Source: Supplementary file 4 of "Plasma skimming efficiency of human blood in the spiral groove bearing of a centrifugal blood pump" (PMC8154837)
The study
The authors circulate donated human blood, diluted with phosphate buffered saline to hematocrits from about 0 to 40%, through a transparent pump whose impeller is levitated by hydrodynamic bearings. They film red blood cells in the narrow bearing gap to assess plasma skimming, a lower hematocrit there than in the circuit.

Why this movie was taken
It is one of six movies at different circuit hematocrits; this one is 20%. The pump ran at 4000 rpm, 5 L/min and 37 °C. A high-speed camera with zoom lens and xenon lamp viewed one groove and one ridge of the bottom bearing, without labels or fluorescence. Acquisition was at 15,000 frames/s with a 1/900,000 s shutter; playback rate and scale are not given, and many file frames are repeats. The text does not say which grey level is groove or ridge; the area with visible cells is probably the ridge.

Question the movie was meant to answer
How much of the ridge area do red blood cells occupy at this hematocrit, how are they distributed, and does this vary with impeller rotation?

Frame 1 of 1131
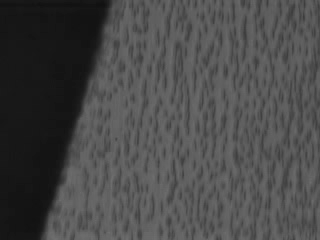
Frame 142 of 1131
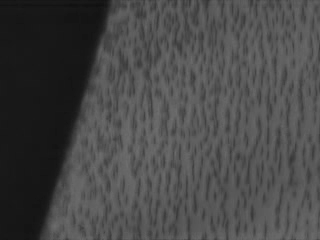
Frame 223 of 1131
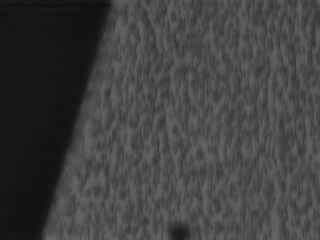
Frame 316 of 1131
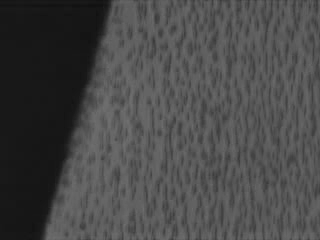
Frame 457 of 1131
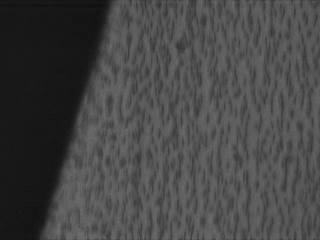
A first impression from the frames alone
Refilling front is oblique: it varies along the flow as well as away from the groove. Frames: at 142 crowded short cells fill the groove-side corner at one end of the field, while the opposite inner corner still has clear single files. Frame 33 shows a similar diagonal contrast. The notes describe mainly a groove-to-inner lag. Inference: the groove edge lies at a shallow angle to the cells' long axis, so cells carried along that axis from the edge would reach inner positions progressively later. The lag of about four file frames may therefore be simple transport of a cell-rich front from the groove. A thickness or pressure pattern carried by the impeller would move at impeller speed instead, so front speed could separate pulsed inflow from changing film depth.

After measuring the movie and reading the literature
Blood-cell fronts cross pump bearing near cell speed
In a blood pump's narrow bearing gap, crowded and sparse patches of red blood cells usually cross the ridge as slanted fronts that on average move at about the cells' own speed, half the impeller's, although single fronts vary and crowded ones often do not fit.

First, what went against the idea. Judged one at a time, 72 of 103 cover changes in the 10-25% movies have an axial speed nearer the cells' than the impeller's; 31 do not. In the 20% movie it is 14 of 23, and only 4 of 12 in the crowded half. The named refilling at frame 140 runs at about 167 pixels per acquired frame, between the two. Three turns at one phase, and one event at another, show no inward delay from the groove. Film depth, cell height and the groove interior could not be tested.

The oblique front itself is real. At frames 139-143 crowding appears first at the upper groove-side corner while the opposite inner corner still has single files. Later arrival both inward and down the cell axis is found in 90 of 103 transitions, for emptying and refilling.

Speed was tested three ways. Cells shift 122-125 pixels down the image per acquired frame in four movies, and the known skipped pairs show no such peak. In the two densest movies they shift 100 and 85. Dust on the impeller recurs displaced by -129 or +130 pixels after 225 or 226 frames, giving 259 pixels per frame; other movies give 241-257. The average front, measured against neighbouring turns so that different cells are compared, moves along the cell axis at 129 [123,145] at 20%, 122 at 15% and 130 at 10%. That matches cells, not impeller. At 25% it is 157 [130,176], and same-turn emptying there fits the impeller rather than the cells. At 30% the fit fails; at 35% no front was fitted.

So transport near cell speed best explains the average front at 10-20%, and best in sparse transitions (10 of 11, 12 of 12 and 13 of 15 at 20, 15 and 10%). Impeller-carried changes may add to crowded ones.

A second step is weaker. If the edge switched everywhere at once, the inward delay would be twice that seen. Arrival along the edge strip is compatible with impeller speed, 3.9 [1.5,5.7] against 3.9 thousandths of a frame per pixel, but the range is wide. Supply at the edge timed by the impeller is therefore an inference. The reader's choice between cells and impeller may be false, since each could govern one step.

The source paper plots the ridge average by phase and calls the cells homogeneously dispersed, with no front. The nearest opened paper, PMC11345322, reports that shear flow dominates such a gap. What is left as new is the travelling front and its speed. The physics is ordinary, and the movies probably come from one preparation.

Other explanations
1. Film-depth, pressure or optical pattern moving over the ridge with the impeller (t_y 3.9e-3 whatever its slant). Against: averaged cross-turn t_y lower bounds 6.9, 7.9, 7.3 and 5.7 at 20, 15, 10 and 25%. For: 31 of 103 single transitions are nearer that speed, and 25% emptying includes it. So excluded as the sole cause of the average front, not as a contributor to some, mainly dense, transitions. About 12% as main cause.
2. Edge switching everywhere at once, then transport: predicts t_x 27e-3; measured 14-16e-3 at 10-20%. Not supported.
3. Uniform arrival (the reader's refutation): t_x and t_y intervals exclude zero in 4 of 4 movies at 10-25%.
4. Inward cell migration: cells shift -1 to -2 px/frame sideways, toward the groove, while the inward phase speed is about 70 px/frame. Not supported.
5. Same random cells passing through the bins: cross-turn control keeps the slopes, except that 25% changes from 5.4 to 6.4.
6. Impeller shadows: seen at 97, 141, 979; local-contrast cover reduces them but they may disturb single events.
7. Saturated cover or cells at several depths distorting dense transitions: fits the dense-half failures; untested.

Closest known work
Nearest: PMC11345322 (opened at passages). Another pump; measures cell-flow direction in the ridge gap from blur, states that Couette flow dominates there, and that skimming is best with the groove within 5 degrees of flow. Same: near-circumferential cell flow across a slanted groove edge. Left as new: the travelling cover front and its comparison with measured cell and impeller speeds.
PMC8154837 (source, opened): same movies, phase-dependent ridge average, no front or speeds.
Not opened: Murashige 2015 and a later Murashige plasma-skimming paper, Leslie 2013 on cell exclusion in Couette flow, and the authors' 2016 bovine study; searches did not return them. PMC6589295: abstract only.

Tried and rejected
First contrast script gave no output, rewritten. Dust cannot be followed between neighbouring frames: marks in the top 60 px were seen again in 6 of 45, 0 of 43, 2 of 36 and 2 of 41 next frames; speed was taken from recurrence after a turn instead, with 25% giving 241, lower than the rest. Edge-strip test at 25% is uninformative ([-2.7,10.1]) and the narrowest strip at 20% is wide ([0.2,8.0]). 30% plane fit fails (correlation 0.21, t_y [0.3,10.8]). The 35% movie has little cover change (sd 0.032) and slower cells; no front was fitted. My earlier statement that impeller-carried patterns were excluded on the ridge was too strong and has been narrowed after the single-event test. No physical scale is given; only pixels and ratios are claimed. Tests still missing: gap depth by phase, cell height, groove interior, independent preparations.

